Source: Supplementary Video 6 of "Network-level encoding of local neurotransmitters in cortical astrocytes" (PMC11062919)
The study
The authors use two-photon imaging of mouse astrocytes to ask how they respond to the neurotransmitters GABA and glutamate, at the level of part of a cell, a whole cell and a group of neighbouring cells.

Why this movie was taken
It shows a field of astrocytes before and after glutamate is released by laser at one small spot on one cell. The tissue is an acute slice of visual cortex (V1) from a young mouse, apparently wild type (the caption does not say). Astrocytes express the cytosolic calcium sensor GCaMP6f (brighter when calcium rises). Caged glutamate (RuBi-glutamate, 300 µM) is in the bath, with TTX to block action potentials. Single panel, raw fluorescence in false colour: black/red is low, yellow/white is high. The word "glutamate" and a white arrow pointing to the release site appear once glutamate has been uncaged (10 pulses of 100 ms). About 1.4 frames per second, about 5 min in all, with uncaging at about 2.5 min. Scale bar 50 µm.

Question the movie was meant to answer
Does astrocyte calcium activity change after glutamate is released at one spot, and if so, where and when?

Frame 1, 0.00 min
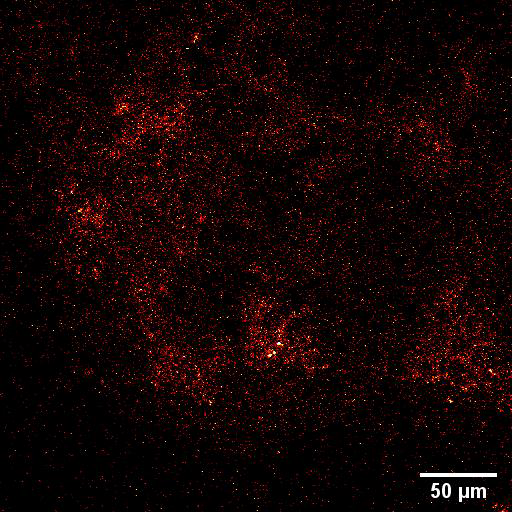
Cortical astrocytes each fill their own bushy territory, roughly 50 µm across, with fine processes that wrap synapses and meet those of their neighbours, where gap junctions couple the cells. Here several such territories appear as diffuse, soft-edged patches of dim GCaMP6f signal, because most of the sensor sits in processes too thin to resolve; the dark gaps between them probably hold neuronal cell bodies, vessels, or astrocytes with little sensor.

In other work, astrocytes sense glutamate through metabotropic receptors (mainly mGluR5 in young animals, and mGluR3), which can release calcium from internal stores, and clear it through the transporters GLT-1 and GLAST. The experiment will free glutamate at one spot on one cell and ask whether calcium changes there, across that cell, or in its neighbours. TTX blocks action potentials, so spiking neurons should not relay the signal.

For now the glutamate is still caged and the network looks near rest: signal is low across most territories, with no cell lit throughout. A few micrometre-sized bright points in one lower-central astrocyte may be local spontaneous calcium events in its processes, but a single frame cannot separate these from steady autofluorescence. Brightness differences between cells may likewise reflect sensor expression rather than calcium.

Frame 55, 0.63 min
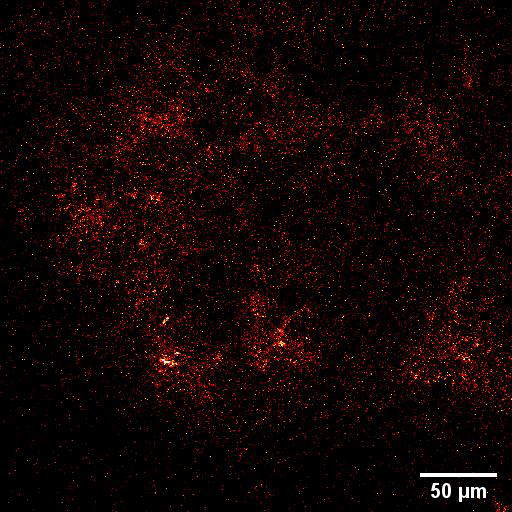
The astrocytes are active at rest: small parts of single cells raise calcium and recover while the rest of the cell stays dim. In the lower-central astrocyte, the lower bright points persist for about 20 s and then fade, so these were calcium events rather than steady autofluorescence, as the first note left open. A spot and attached branch above them stay visible and could partly reflect a thicker, sensor-rich process.

The neighbour to its left lights briefly at one point early on, goes quiet, then ends the interval with a brighter cluster and a separate short process lit about 25 µm away. A spot in the territory above it appears, dims and returns at the same place, suggesting a preferred site of release or entry.

With TTX present and no uncaging yet, spikes are unlikely to be the trigger. Spontaneous store release through IP3 receptors, calcium entry across the membrane, or spike-independent transmitter release could each explain it. No event fills a cell or visibly crosses to a neighbour; this is the baseline glutamate must exceed.

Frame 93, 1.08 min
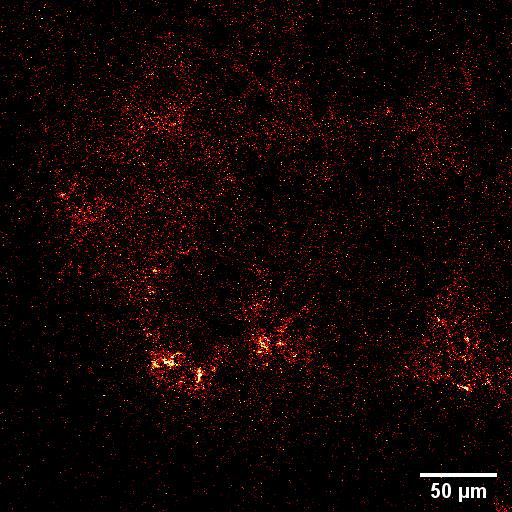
The astrocytes' spontaneous calcium activity rises and falls, then strengthens sharply at the end, still with no glutamate released. In the lower-left astrocyte, the earlier cluster fades by 0.79 min, returns weakly and shifts among nearby processes. Within about 4 s it then widens to roughly 20 µm, while a second process lights about 20 µm away. The tissue between them stays dimmer, so the frames show two active regions rather than a wave crossing the cell.

The lower-central astrocyte has a brief event at its edge at 0.79 min, gone in the next sampled frame. A weak spot beside its persistent branch later becomes a bright cluster. A short process at the edge of the lower-right astrocyte also lights.

Larger events probably arise when calcium release recruits neighbouring IP3 receptors, though entry could contribute. Near-simultaneous activity across cells could reflect coupling, a shared signal or chance. Any glutamate response must therefore exceed a baseline that already includes multi-site bursts.

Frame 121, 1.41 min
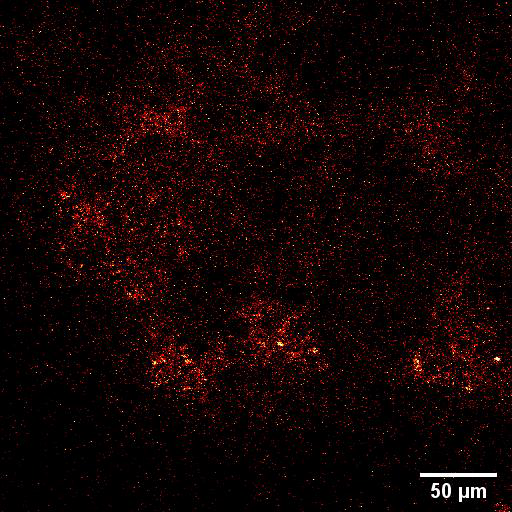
The burst in the lower-left astrocyte ends as quickly as it began: within about 3 s the wide cluster shrinks to one spot at the cell's edge and the second process dims. Calcium was probably pumped back into stores by SERCA and out across the membrane, while high calcium helped close IP3 receptors. The edge spot still glows on and off through 1.41 min, so one small domain keeps releasing or admitting calcium after the rest recovers.

Activity continues elsewhere. The lower-right astrocyte lights a new site at its left margin by 1.14 min, which stays active with fluctuations as its earlier process fades. In the upper-left territory, a brief spot appears, lies roughly 10 µm farther out 3 s later, then disappears, perhaps calcium travelling along a process or two separate events. The lower-central cell's new cluster weakens while its branch persists.

These shifting, asynchronous sites weaken the idea of a shared signal. The resting network seems to return from bursts to local activity without recruiting whole cells.

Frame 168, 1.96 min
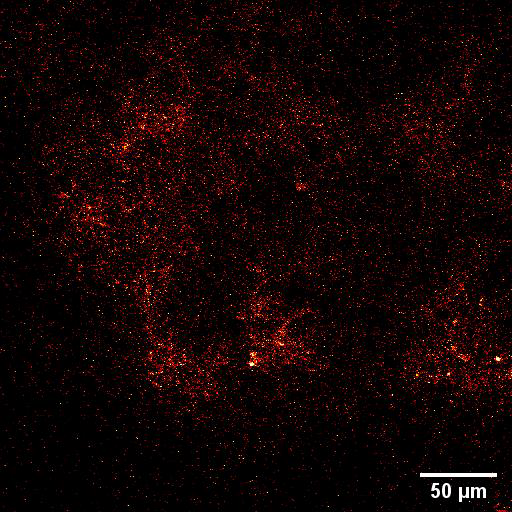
Activity in the lower-left astrocyte moves out of its body region into a strand of processes reaching up toward the neighbouring territory, then returns to the body. After its earlier edge spots fade by 1.60 min, one point on the strand lights from about 1.62 min for some 6 s. As it fades, a cluster about 30 µm above lights from 1.72 min. Only some 3 s later do spots appear about 20 µm below, at 1.76 min, then about 30 µm below, in the body, peaking near 1.80 min. All weaken by 1.87 min. The staggered order suits separate hotspots, or stepwise IP3-receptor recruitment in each direction, better than one front leaving the point. If the upper cluster belongs to the neighbour, gap-junction coupling is possible, but the border between the cells is unresolved.

The lower-central astrocyte's branch keeps its shape throughout, supporting a thick, sensor-rich process, although its bright spot fluctuates. From about 1.92 min this cell ignites a pair of compact points at its lower margin, about 20 µm away, still bright at 1.96 min. The upper-left territory gains a spot at 1.87 min, and the lower-right cell keeps shifting between sites. All this precedes uncaging, so apparent spread alone would not prove a glutamate response.

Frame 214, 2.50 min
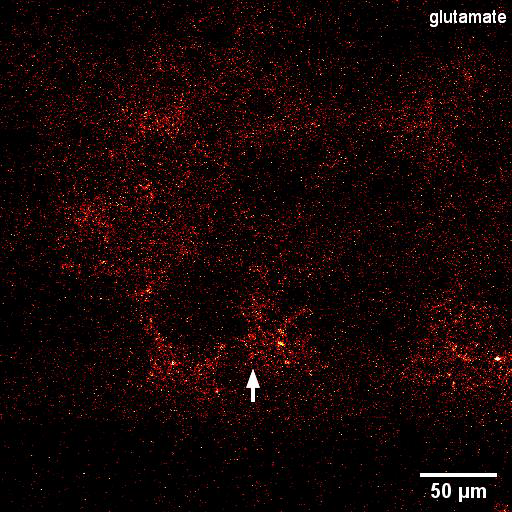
Glutamate is now being freed at the lower margin of the lower-central astrocyte, but no calcium response is evident yet. The haze crossing the field lies in bands about as wide as one 100 ms pulse in the scan, so it is uncaging light rather than network-wide calcium. The cell is dim at the release site, and its brightest point, about 20 µm away at the base of the branch, was already as bright before uncaging. Store release through mGluRs takes time, since receptors must first drive IP3 production; astrocyte responses in other work often take seconds or longer.

The release site already signals on its own. The spontaneous pair of points seen there at 1.96 min lasted about 7 s and was gone by 2.06 min. In the last 3 s before uncaging, a point about 5 µm from the site flashed and faded, beside another on the left margin about 15 µm away that had been lit for several seconds. A new signal here therefore need not be evoked by glutamate.

Elsewhere, the same cell lit a site at its lower right margin for about 7 s until 2.35 min, and the strand's upper cluster brightened at 2.41 min. Both have weakened by 2.50 min, giving a baseline of brief, scattered events.

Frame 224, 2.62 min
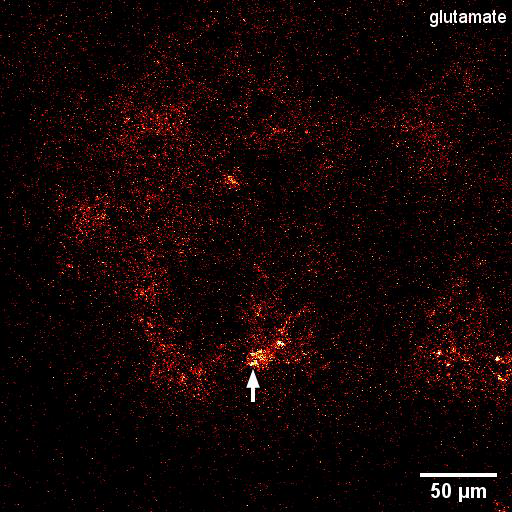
The targeted astrocyte now mounts a calcium response at the release site, and it grows into the cell. A point lights beside the site by 2.52 min, within about 2 s of the first pulse and while release is still under way, then spreads from about 2.53 min into a patch some 15 µm across that reaches the branch base about 20 µm away by 2.62 min. Duration does not yet set this apart, because the spontaneous flash here near 1.96 min lasted about 7 s. Extent does: that flash stayed as two compact points, while the patch covers about three times the area of the largest baseline event in this part of the cell. An evoked response is therefore likely.

Rapid onset followed by seconds of growth fits mGluR-driven IP3 and store release that recruits neighbouring IP3 receptors. Calcium entry, for instance through sodium–calcium exchange reversed by glutamate uptake, could contribute. Spreading glutamate might also widen the patch, though transporters should limit this.

The cell's upper territory and its left neighbour show no comparable rise. A spot about 120 µm away flickers and then brightens by 2.62 min, and the lower-right astrocyte stays active at its margin; both could be spontaneous, so network spread is not yet shown.

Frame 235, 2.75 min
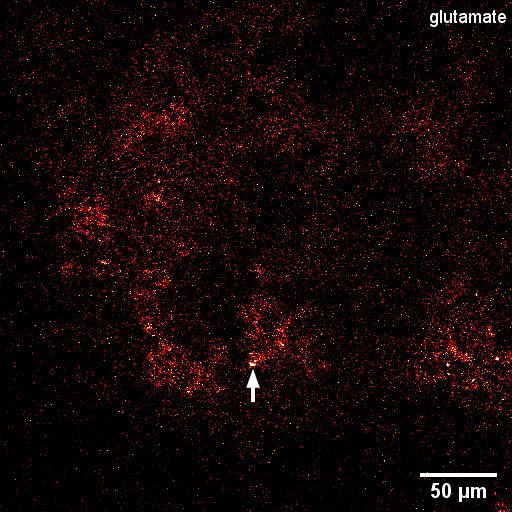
The targeted astrocyte's calcium response reaches its widest extent and then contracts back toward the release site. From 2.62 to 2.66 min the patch joins the already bright branch base, forming a band about 30 µm long that is largest near 2.64 min. From 2.67 min the band breaks down within about 2 s, and by 2.70 min a compact spot beside the release site dominates, with weaker signal along the branch. At 2.75 min that spot has lasted about 14 s, roughly twice as long as the spontaneous flash at the same place, which strengthens the case for an evoked response. The cell's upper territory shows only a brief spot at 2.66 min. The retreat probably reflects reuptake into stores, extrusion and IP3-receptor inactivation, while lingering IP3 or entry may sustain the remaining spot.

Other astrocytes are also active. A short process about 115 µm away brightens from 2.66 min, and the strand gains a cluster about 80 µm away that peaks near 2.69 min and is weakening by 2.75 min. The spot 120 µm away has mostly faded by 2.66 min. No wave links these sites to the target, and similar events preceded uncaging, so recruitment through gap junctions remains possible but unproven.

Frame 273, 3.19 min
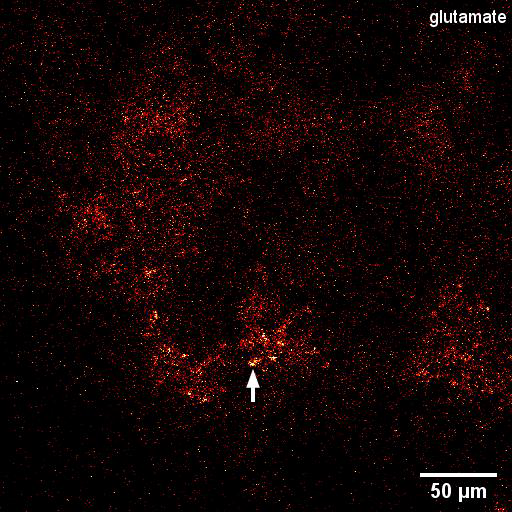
The targeted astrocyte keeps calcium raised at the release site and, by 3.19 min, reactivates the territory around it. The spot beside the site is lit in every sampled frame, so it has probably lasted about 40 s, far longer than the brief flash at this margin before uncaging. Signal along the branch fluctuates, reaching toward its outer end at 2.90 min. By 3.19 min several points light between the site and the branch base, within about 20 µm. Lingering IP3 with repeated store release, or continued entry, could sustain this; a laser-damaged spot might also stay bright, but would less easily explain the renewed activity nearby.

The left neighbour lights along its strand and lower edge at 2.90 min, then forms a band about 30 µm long at 2.97 min that fades by 3.04 min. Separate sites return by 3.12 min, and its lower margin is active at 3.19 min. The delay after uncaging would suit slow gap-junction signalling, but this cell burst similarly at baseline and no wave connects the two.

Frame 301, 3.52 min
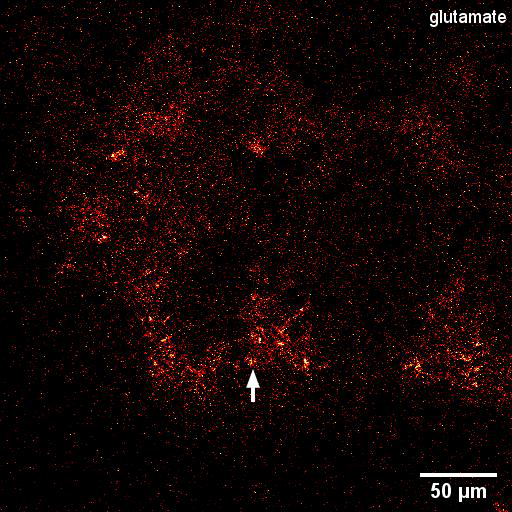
The targeted astrocyte keeps its release-site domain active for about a minute after uncaging, though the spot is weaker by 3.52 min, so sustained IP3 or calcium entry may be waning. Beyond it, calcium rises only in separate places: a short process in the cell's upper territory, about 45 µm from the site, lights at 3.36 min and is gone by 3.42 min. A site on the lower right margin then lights at 3.52 min, where this cell was also active just before uncaging. Parts of the cell thus still signal independently rather than as one unit.

The left neighbour lights its lower right margin, about 35 µm from the release site, at 3.36–3.38 min and again near 3.45 min, ending by 3.50 min. This is the place that burst spontaneously near 1.08 min, so its nearness to the target does not show coupling.

Farther away, a group of spots about 90 µm from the target peaks at 3.30 min and vanishes. The strand's upper cluster becomes a branched patch about 25 µm wide at 3.46 min, then fades within 4 s. The lower-right astrocyte flares at its lower margin, and two upper territories gain spots by 3.52 min. This scattered activity could be raised by glutamate through gap junctions, but the order shows no outward wave.

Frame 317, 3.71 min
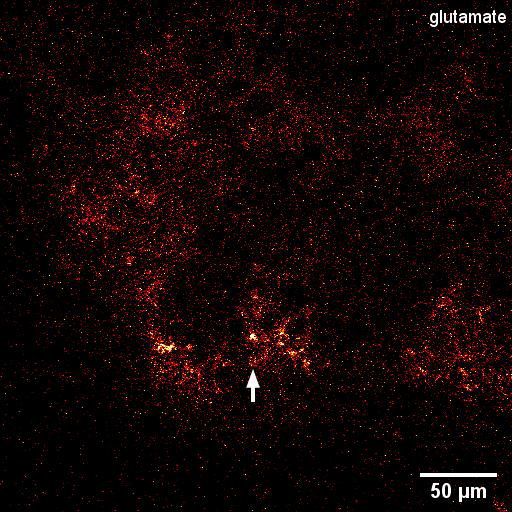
The targeted astrocyte's long-lasting signal at the release site declines, and activity shifts to other parts of the cell. That spot was bright for about a minute; since about 3.5 min it has kept roughly half or less of its rise, with a brief low near 3.68 min. Its decline suggests that IP3 or calcium entry there is running down, and it argues against lasting laser damage as the sole cause. Elsewhere, a site in the upper territory, close to the one active at 3.36 min, lights at 3.65 min. By 3.71 min a brighter point appears about 17 µm above the release site, while a chain of points links the branch base to the lower right margin. Late glutamate-driven signalling could cause this, but so could spontaneous release.

In the left neighbour, a strand cluster lights at 3.62–3.65 min, then processes about 40 µm below brighten from 3.67 min and flare by 3.71 min. Calcium may have travelled down, though a weak lower spot was present at 3.62 min. The two cells brighten together across dim tissue, so coupling remains possible but unproven.

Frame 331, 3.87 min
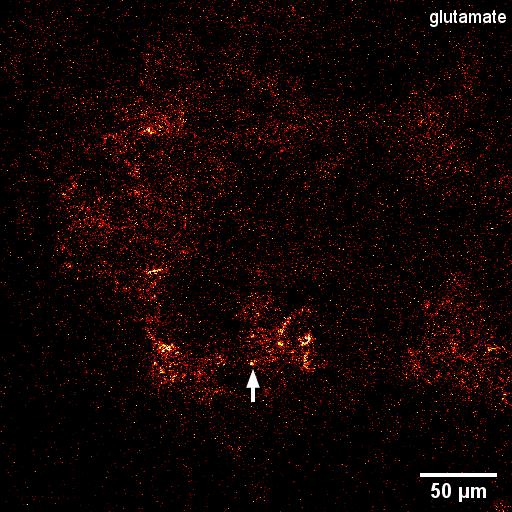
The targeted astrocyte's release-site domain stays weakly active, flickering around half of its earlier rise from 3.72 to 3.87 min without a sustained recovery. This pattern fits small repeated store release that refills between events, though intermittent calcium entry could also explain it. The stronger signals are elsewhere in the cell. The point about 17 µm above the site dims by 3.77 min. The lower right margin brightens to 3.77 min, weakens, then flares along roughly 20 µm of processes by 3.87 min while the branch lights toward its outer end; the upper territory stays fairly dim.

The left neighbour keeps its cluster lit for about 10 s, outlasting several earlier bursts, and adds sites roughly 15 µm below from 3.81 min. By 3.87 min a short process lights about 50 µm above the cluster, alongside a separate spot in the upper-left territory. Their near-coincidence could reflect coupling or chance, since no wave links them. Activity more than a minute after uncaging remains strong but local, and lasting glutamate signalling is still only one explanation.

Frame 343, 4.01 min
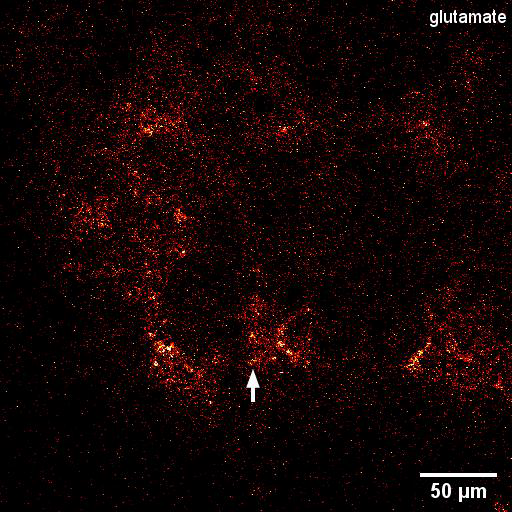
The targeted astrocyte passes activity from one domain to another without ever lighting as a whole. Its lower right margin fades by 3.94 min, while a cluster in the upper territory, about 35 µm above the release site, lights at 3.90 min and subsides by 3.97 min. A chain from the branch base toward the lower right margin and a point at the branch's outer end both outlast it. The release-site spot still flickers at about half of its earlier rise, and the point about 17 µm above it, active at 3.71 min, is lit again at 4.01 min. Such reuse of sites suggests fixed hotspots, probably rich in IP3 receptors or entry channels, that refill between events.

The left neighbour spreads from its cluster into processes about 15 µm below by 3.90 min, then lights its lower right margin at 3.97 min, perhaps by local recruitment. At 4.01 min the lower-right astrocyte abruptly lights a band about 20 µm long at its left margin, where it was also active before uncaging. Upper territories gain spots too, but these distant sites light together with no wave from the target, so a lasting glutamate effect remains unproven.

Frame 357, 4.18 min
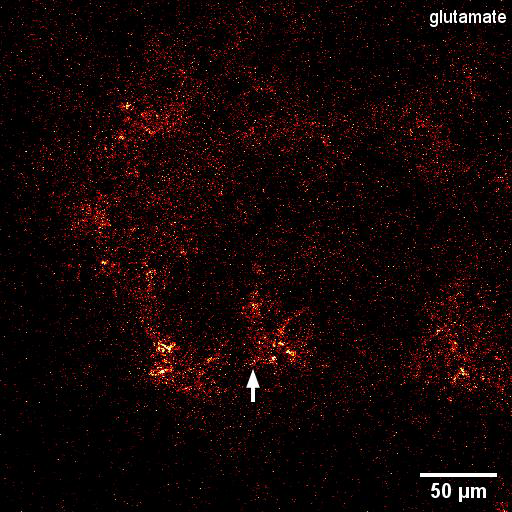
The targeted astrocyte shifts activity again to its upper territory, about 40 µm from the release site. Signal there strengthens from 4.10 min, forms a bright cluster about 16 µm long at 4.15 min and is mostly gone 2 s later. This area also lit near 3.36, 3.65 and 3.90 min, so it may be recharging over roughly 15 s, consistent with store refilling and recovery of IP3 receptors, though four events cannot establish a rhythm. The lower right margin and branch stay active throughout, whereas the release-site spot brightens only briefly, near 4.10 min, and a point about 12 µm beside it is brighter by 4.18 min. The cell's activity is thus no longer centred where glutamate was freed.

The left neighbour keeps its cluster lit and by 4.18 min strongly lights processes 15 µm below, where weaker signal had appeared. The lower-right astrocyte's band ends by 4.07 min, then other sites light. Without an outward sequence, these events could be coupled or independent.

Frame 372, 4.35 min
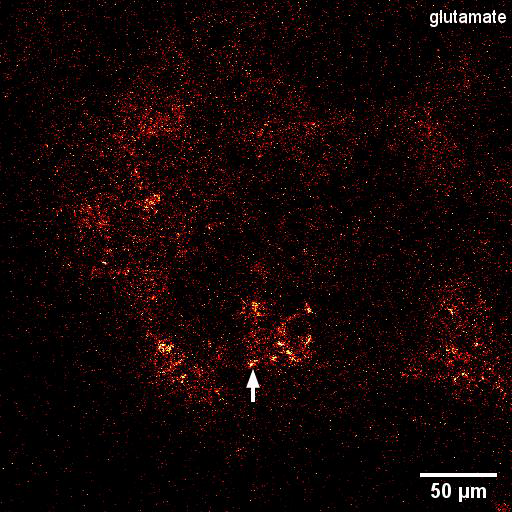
The targeted astrocyte now activates many domains almost together, its broadest pattern in several notes. A point at the edge of its upper territory, about 35 µm from the release site, brightens by 4.27 min, peaks at 4.30 min and weakens. The branch's outer end then lights at 4.32 min. By 4.35 min that tip, the right edge below it and the upper cluster are bright, alongside the persistent branch base and lower right margin. The release-site spot, weak since about 3.5 min, also rises abruptly from 4.33 min toward the level it held in the minute after uncaging. A cell-wide rise in IP3 could bring separate hotspots to threshold together, but independent events could overlap by chance. The upper territory's return only about 9 s after its 4.15 min burst, at a slightly different point, weakens the 15 s recharging interval I suggested.

The left neighbour's lower processes flare at 4.20 min and fade by 4.27 min while its cluster persists; sites toward its lower right margin light by 4.35 min. A new cluster about 120 µm from the target grows from 4.30 min, before the target's broadest activity, so that burst cannot have triggered it.

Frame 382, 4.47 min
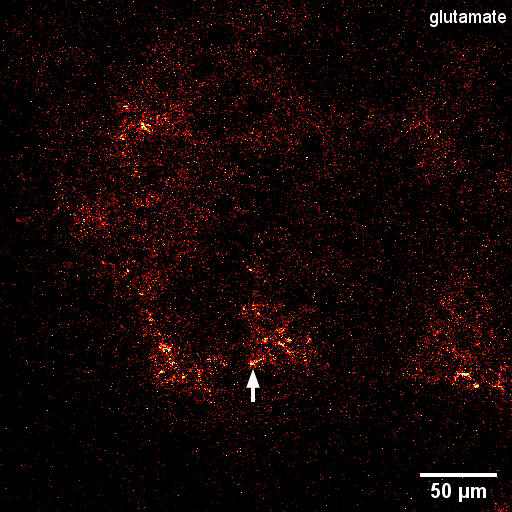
The targeted astrocyte's broad activity breaks up and gathers again near the release site. The branch tip dims within about 2 s, so the many-domain pattern at 4.35 min was brief. The upper cluster lasts until about 4.45 min, then weakens, while a process above it, about 60 µm from the release site and probably belonging to the same cell, lights from 4.40 min. By 4.47 min the release-site spot, still bright, has a short process lit beside it, and new points up to about 20 µm away lie between it and the branch base. This is the region that responded after uncaging, so a hotspot left more excitable by glutamate is possible, but spontaneous reuse would look the same.

The left neighbour's lower right margin flares at 4.38–4.39 min and fades, then signal runs from its lasting cluster into the strand above and processes below. The cluster about 120 µm from the target dims as an upper-left site roughly 50 µm beyond it brightens from 4.41 min. The lower-right astrocyte lights its lower margin at about the same time and stays active. Without a connecting wave, these sites probably fire locally, though coupling remains possible.

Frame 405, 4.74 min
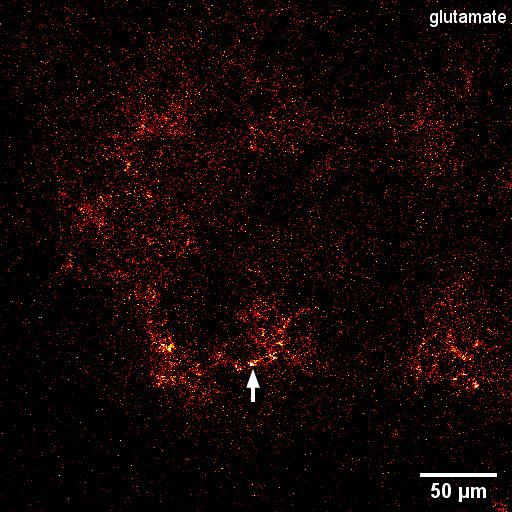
The targeted astrocyte reactivates the processes joining its release-site domain to the branch, more than two minutes after uncaging. The site stays lit throughout. The process about 60 µm above it remains lit until about 4.55 min, and an upper cluster about 35 µm away brightens around 4.60–4.65 min, then weakens. By 4.74 min a chain about 30 µm long runs from just left of the site to the branch base, and the branch is visible to its outer end. It covers much of the area of the early evoked band, so these processes probably form a preferred route for local recruitment between IP3-receptor hotspots. Lasting sensitization by glutamate is possible, but spontaneous activity could reuse the same route.

The left neighbour keeps its cluster lit, while a point about 20 µm up the strand peaks near 4.60 min and fades within 3 s. The lower-right astrocyte flares at 4.57 min, then shifts between sites. A point between target and left neighbour lights at 4.65 min, but no signal crosses from one cell to the other, so coupling stays unproven.

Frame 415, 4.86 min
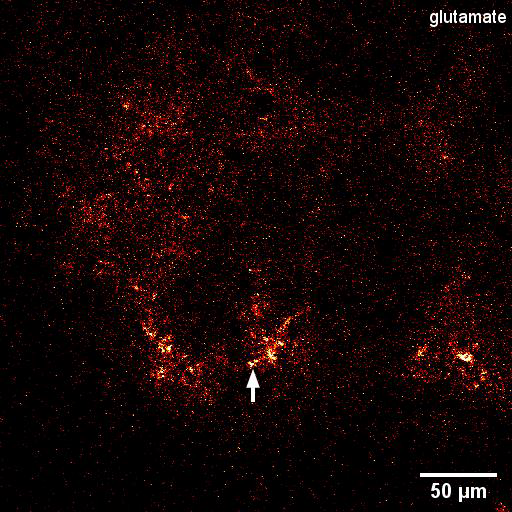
The targeted astrocyte gathers its calcium activity into one strong focus about 12 µm inside the release site, on the route between that site and the branch base, while the release-site domain stays lit. Points above this route brighten at 4.77–4.78 min and weaken by 4.80 min. The focus, already lit at 4.74 min, strengthens from 4.81 min and peaks near 4.85 min as a compact cluster joined to the release-site spot. The branch base itself brightens only slightly, and the branch beyond it is faintly lit. This is the same ground that the early evoked patch covered. Calcium release could be recruiting nearby IP3 receptors along a reused route, but the release site and the focus were both already active, so the frames do not show which drives the other.

The left neighbour keeps its cluster active and, from 4.82 min, lights the strand about 13 µm above it; a spot roughly 45 µm up appears by 4.86 min, perhaps through stepwise recruitment. The lower-right astrocyte brightens at its left margin by 4.80 min, then abruptly lights an interior cluster at about 4.83 min. The three cells are strongly active together more than two minutes after uncaging, yet the tissue between them shows no wave, so coupling and a lasting glutamate effect both remain possible.

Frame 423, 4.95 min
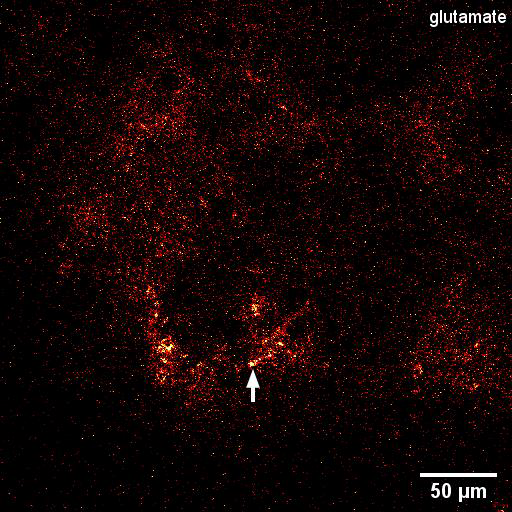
The targeted astrocyte lets the burst between its release site and branch base subside while its upper territory takes over, so its domains still rise and recover separately. The burst weakens over about 4 s, as expected if calcium is being cleared and IP3 receptors are closing. A cluster about 38 µm above the release site brightens from 4.87–4.89 min and is compact and bright at 4.95 min, at a repeatedly used hotspot. The release-site domain stays lit throughout, nearly two and a half minutes after uncaging.

The left neighbour keeps its main cluster active and lights the strand above it. The spot 45 µm up at 4.86 min vanishes within a second, which weakens my stepwise-recruitment reading. A separate point about 38 µm up lights by 4.91 min, and the stretch below it fills in by 4.94 min, so local sites probably joined rather than a front climbing upward.

The lower-right astrocyte's interior cluster collapses by 4.89 min, leaving shifting spots. Glutamate's local response is supported; whether glutamate also drives the lasting activity across cells remains open.

